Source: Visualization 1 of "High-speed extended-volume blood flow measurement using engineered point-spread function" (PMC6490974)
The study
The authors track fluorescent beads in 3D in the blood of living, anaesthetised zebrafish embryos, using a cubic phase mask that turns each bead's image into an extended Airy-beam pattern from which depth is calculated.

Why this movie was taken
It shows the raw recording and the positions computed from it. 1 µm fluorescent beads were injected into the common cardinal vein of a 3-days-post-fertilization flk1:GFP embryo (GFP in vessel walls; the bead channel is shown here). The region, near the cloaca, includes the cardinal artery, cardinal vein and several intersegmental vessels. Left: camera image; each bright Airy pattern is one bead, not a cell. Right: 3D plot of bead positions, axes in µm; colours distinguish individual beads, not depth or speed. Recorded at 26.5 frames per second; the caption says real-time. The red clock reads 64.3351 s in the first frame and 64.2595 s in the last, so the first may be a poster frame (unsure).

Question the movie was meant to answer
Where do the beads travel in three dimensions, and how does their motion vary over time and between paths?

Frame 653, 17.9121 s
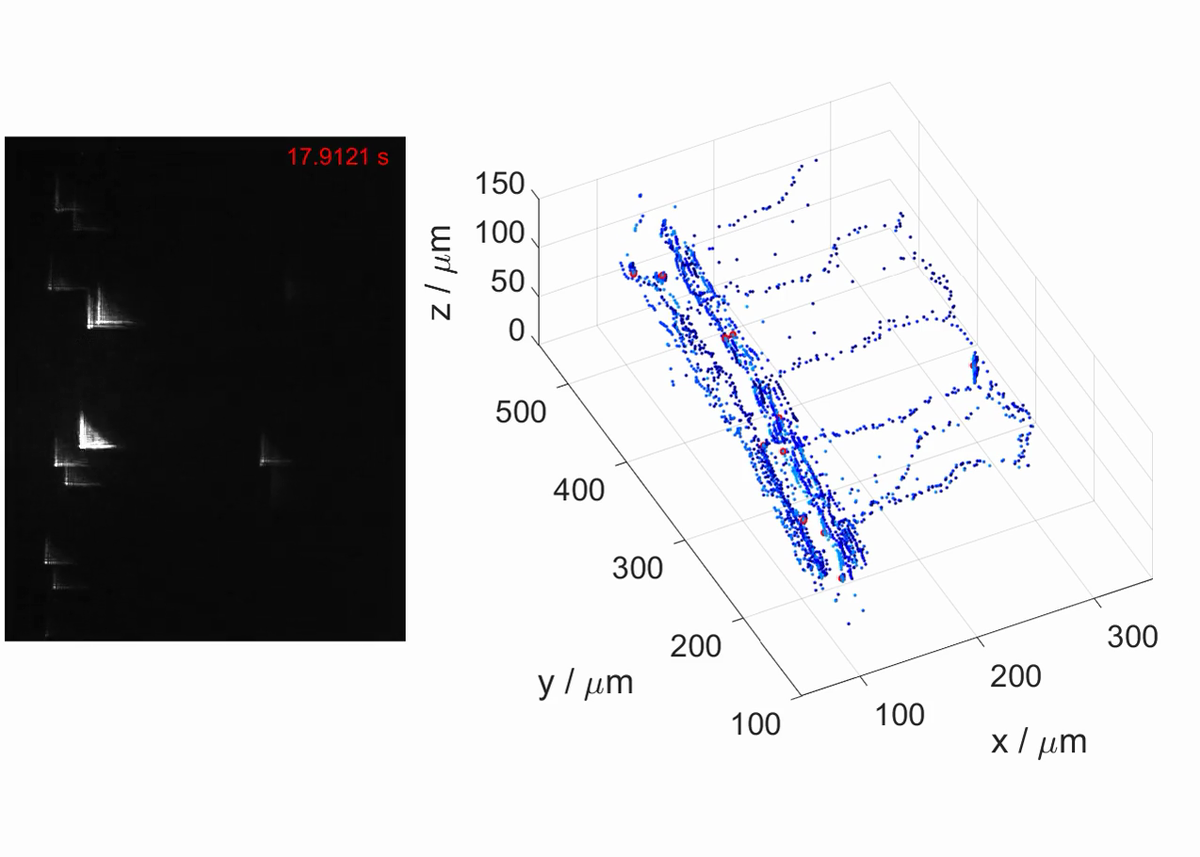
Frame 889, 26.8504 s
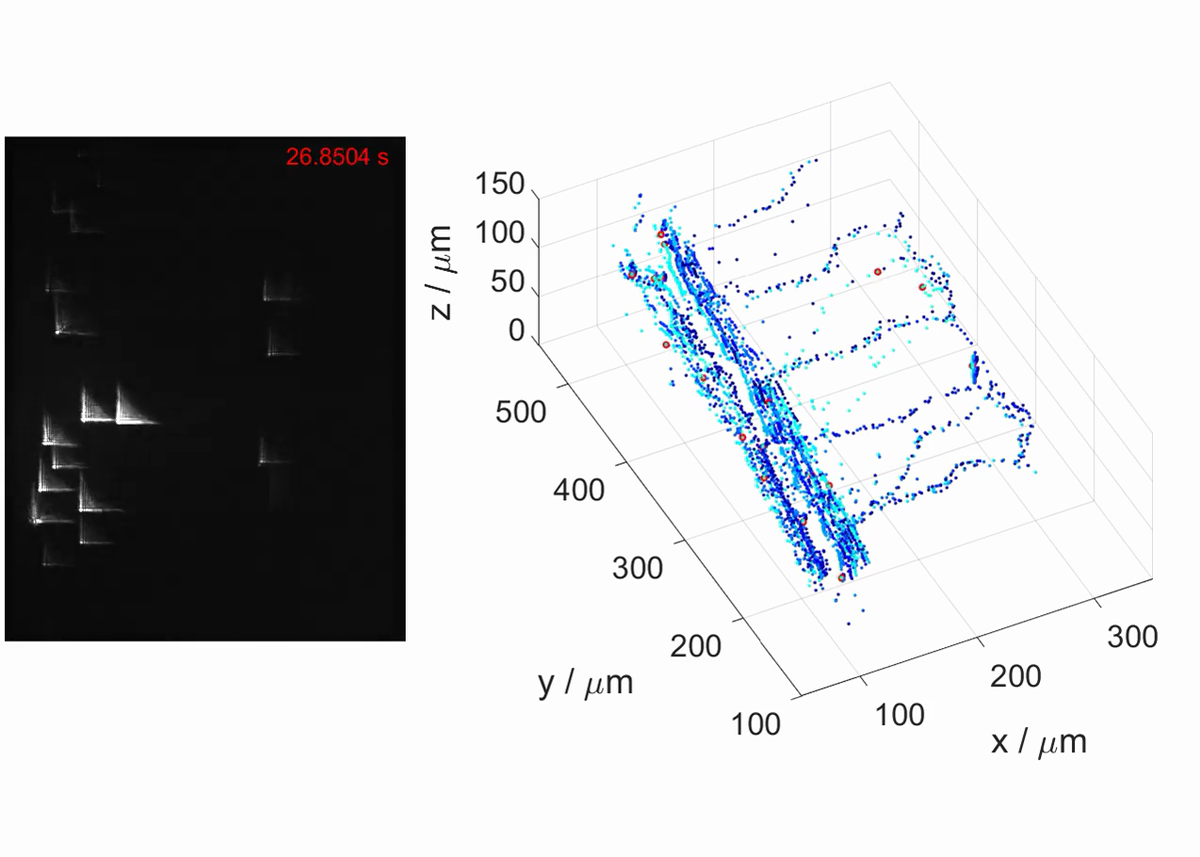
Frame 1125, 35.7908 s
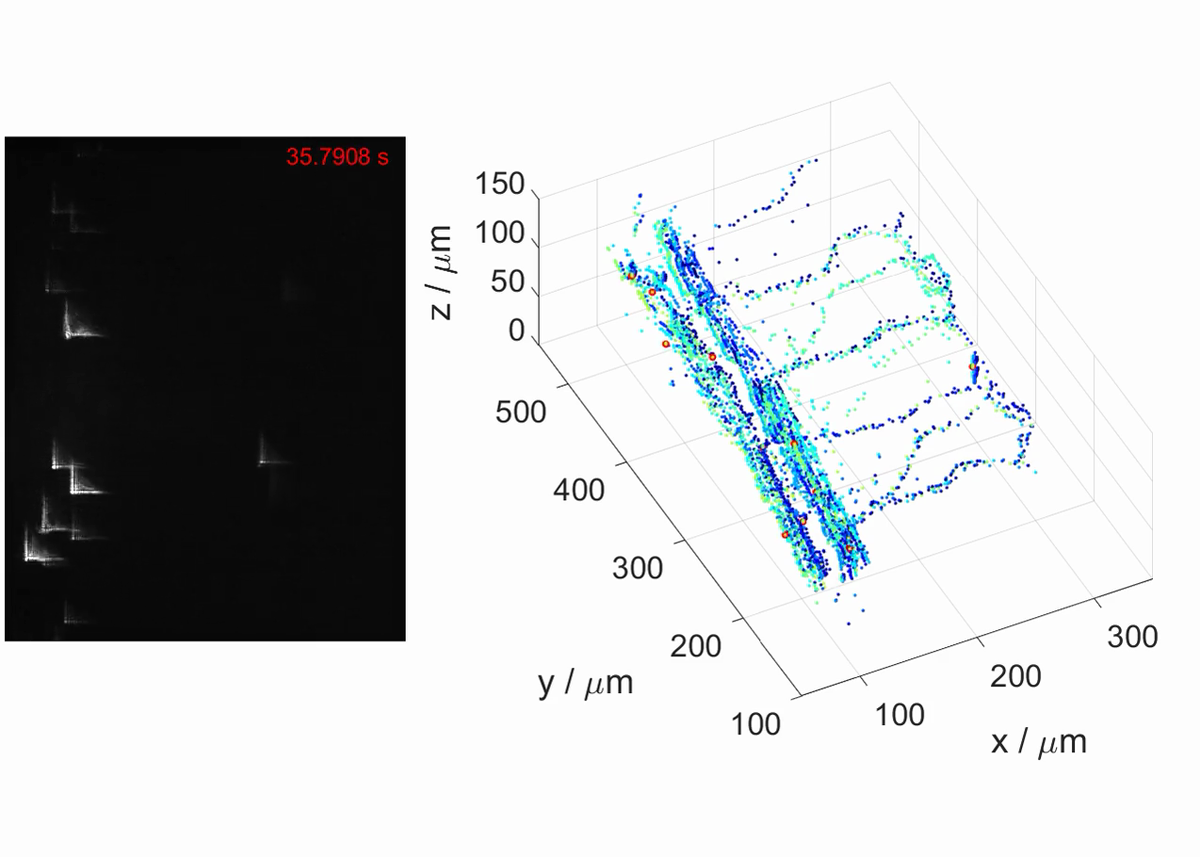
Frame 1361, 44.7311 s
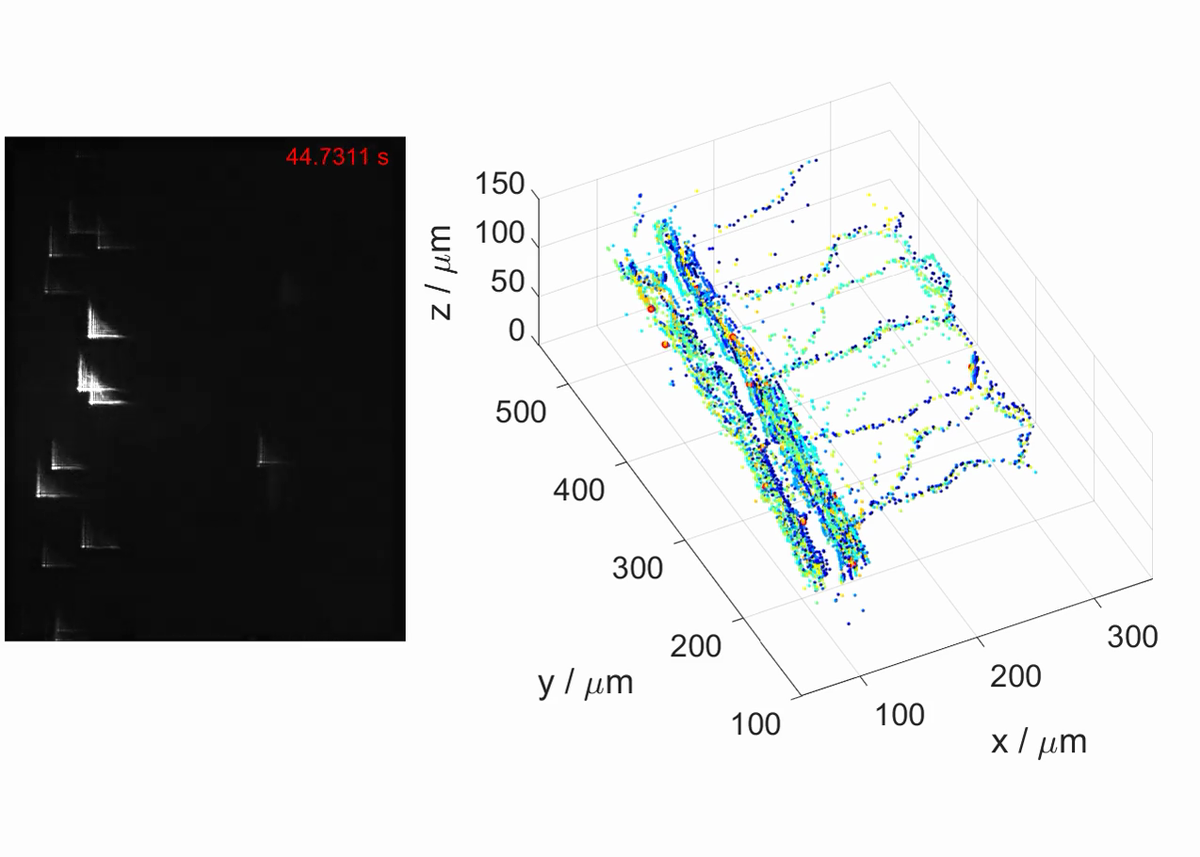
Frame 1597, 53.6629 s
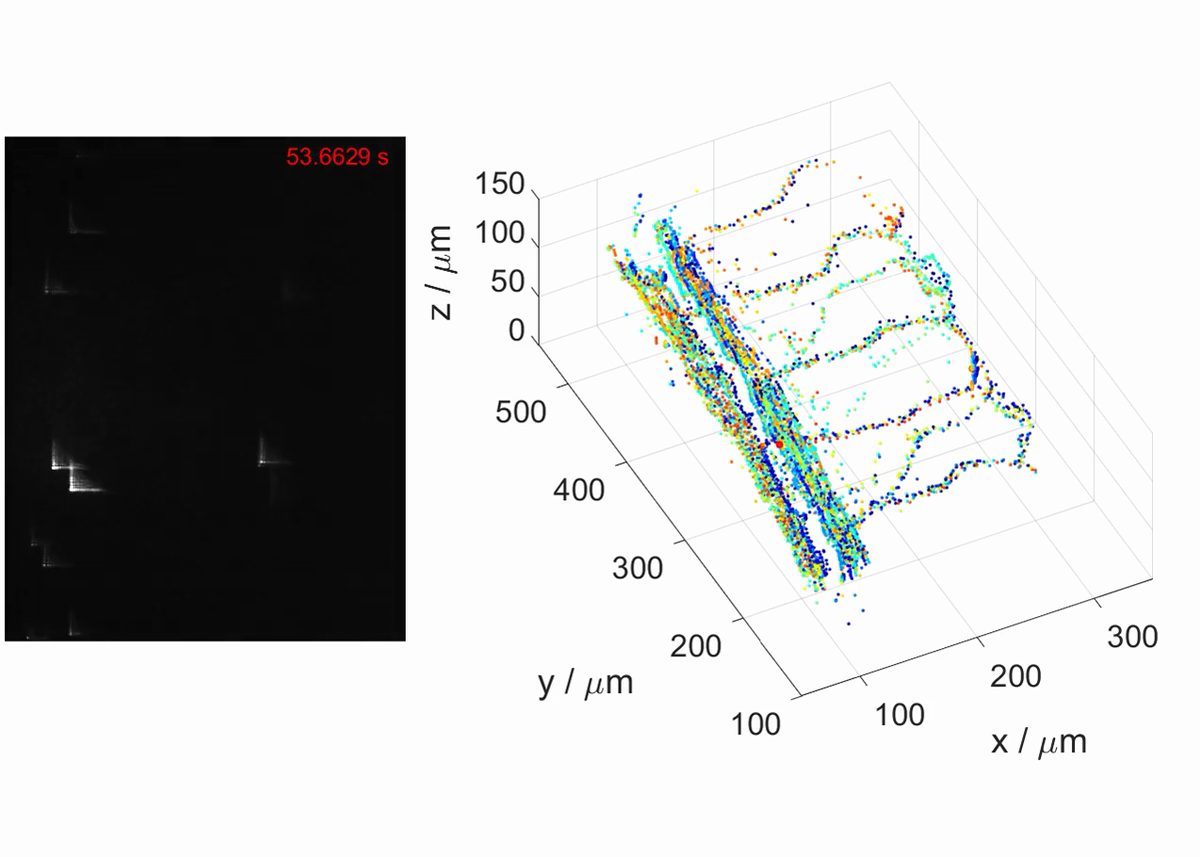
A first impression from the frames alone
One intersegmental vessel appears to carry beads only in the middle of the recording, as if it were perfused intermittently. Seen: the path is nearly empty until about 25 s, then beads appear on or near it repeatedly (about 26.9, 27.8, 29.7, 33.8 and 37.9 s). In the finished plot it is drawn almost entirely in track hues assigned mid-recording, while neighbouring routes carry early, middle and late hues. Heavy trunk traffic at 44-49 s added little to it. The notes called such paths sparsely perfused or newly discovered, but did not consider that use may be limited in time. Inference: the vessel may open and close (for example by a red cell plugging a narrow inlet, or a pressure balance between two feeding arteries), so perfusion in this network could be intermittent. Chance clustering of a few beads is the main rival, and the hue-to-time link is read from the plot, not stated.

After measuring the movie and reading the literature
Quiet vessel busiest mid-recording, but used throughout
In one zebrafish embryo, 8 of the 11 beads seen in a small draining vessel passed in mid-recording, but 3 passed near the start or later on; a surge of beads from the feeding vessels explains part of the cluster, and whether flow also shifted towards this vessel is unresolved.

The path between the second and third routes from the tail is a real intersegmental vessel. Beads in it run from the dorsal side towards the trunk vessels, so it drains blood.

The reader was right that it fills mostly in mid-recording: 8 of 11 bead passages fall between 24.5 and 38.5 s, and none between 1.6 and 25.9 s. 'Only in the middle' is wrong: 3 of 11 pass at 1.5, 43.0 and 51.2 s. All 21 raw event groups in the matching raw region, shared with the neighbouring vein, had plotted positions on one of the two veins, so detection does not create the pattern.

Whether the vessel opens and closes cannot be decided. The test that would settle it, seeing red cells, cannot be run. The test that could make the pattern ordinary came out mixed. Beads reach the dorsal vessel through two rising feeders, and these did surge: 14 of their 27 passages lie in the same window (p=0.0006). Nine of 11 passages follow a feeder passage by under a second, against 3.4 expected (p=0.004). Given the feeder times, so strong a cluster arises about one time in ten.

But the neighbouring vein, fed from the same dorsal vessel, did not surge: 3 of its 15 passages fall in the window (p=0.012 against the feeders' share). This vein beat the neighbour 8 to 3 inside the window and lost 3 to 12 outside. Corrected for choosing the window afterwards, this shift has p between 0.012 and 0.052 by passage list, and p=0.29 if each burst counts once. Against a flat rate, the cluster has p=0.007. So supply explains that beads became plentiful, but not clearly why this vein took most of them. Chance splitting of few beads, entry from the lesser feeder on its own side, or a real shift in flow all remain. Other routes have gaps of 14-22 s, so a long empty spell is not special here.

What is seen is bead passage in one embryo for 64 s. Vessel width, red cells, pressure and plasma flow are untested, and no beads does not mean no flow. The two other movies were opened but have no time axis for this.

The source paper says only that a few tracers enter these vessels; none of its six figures counts them over time. The nearest opened paper, PMC5747476, expects Poisson noise because each such vessel holds a cell or two. Left as new is only the possibility, which I put at 18%, that neighbouring veins trade flow over tens of seconds.

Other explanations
1) A real change in the split between this vein and its neighbour, or plugging that comes and goes (about 22%). For: the neighbour did not share the surge (3 of 15, p=0.012), scan-corrected p=0.012-0.052, 24.5 s gap (p=0.06-0.09). Against: p=0.29 when bursts are collapsed; passages at 1.5, 43.0 and 51.2 s; one embryo; no view of red cells or diameter. The lesser feeding artery carried only 4 passages (23.2-33.2 s) and could favour this vein by side; too few to test (scan p=0.66, gap p=0.35). 2) Pure chance at a constant rate without a feeder surge (about 5%): against it, feeders p=0.0006 and cluster p=0.007, both post hoc. 3) Lost localisations early and late (about 2%): against it, 21 of 21 raw event groups had plotted positions. 4) Hue or display artefact (about 1%): against it, appearance times were measured without hue.

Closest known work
PMC5747476 (opened in passages): nearest. Zebrafish trunk microvessels at 4 dpf usually hold one or two red cells, cells raise resistance as they pass, and Poisson noise in flux is expected. Same: vessels and small-number fluctuation. Differs: red cells, and a model with dorsal-vessel flow suppressed. PMC10721208 (opened in passages): trunk flow model with heartbeat-driven fluctuation, and Marcksl1 knockout embryos with low or zero red cell perfusion; no slow on-off flow in normal vessels in those passages. PMC6737902 (opened in passages): perfused shunts during remodelling, at earlier stages. Six searches found no report of a normal intersegmental vessel switching over tens of seconds. Left as new: only the untested possibility that two neighbouring veins trade beads over tens of seconds.

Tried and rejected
First draft said supply from upstream explained nearly everything; narrowed because the neighbour vein did not share the surge. Its junction-marker argument is partly circular. First full-array analysis ran out of memory and was redone by crop. Raw coordinates alone cannot separate the two veins, because depth shifts them onto each other. New-dot counts undercount later beads on busy routes, so tests use passages. A tail-end dot at 44.3 s was not counted (no raw or dorsal support). Passage lists merge or split some bursts, so p-values are approximate. Red cell imaging, a longer recording and individual bead tracks linked through the junction are the decisive tests and cannot be run here.

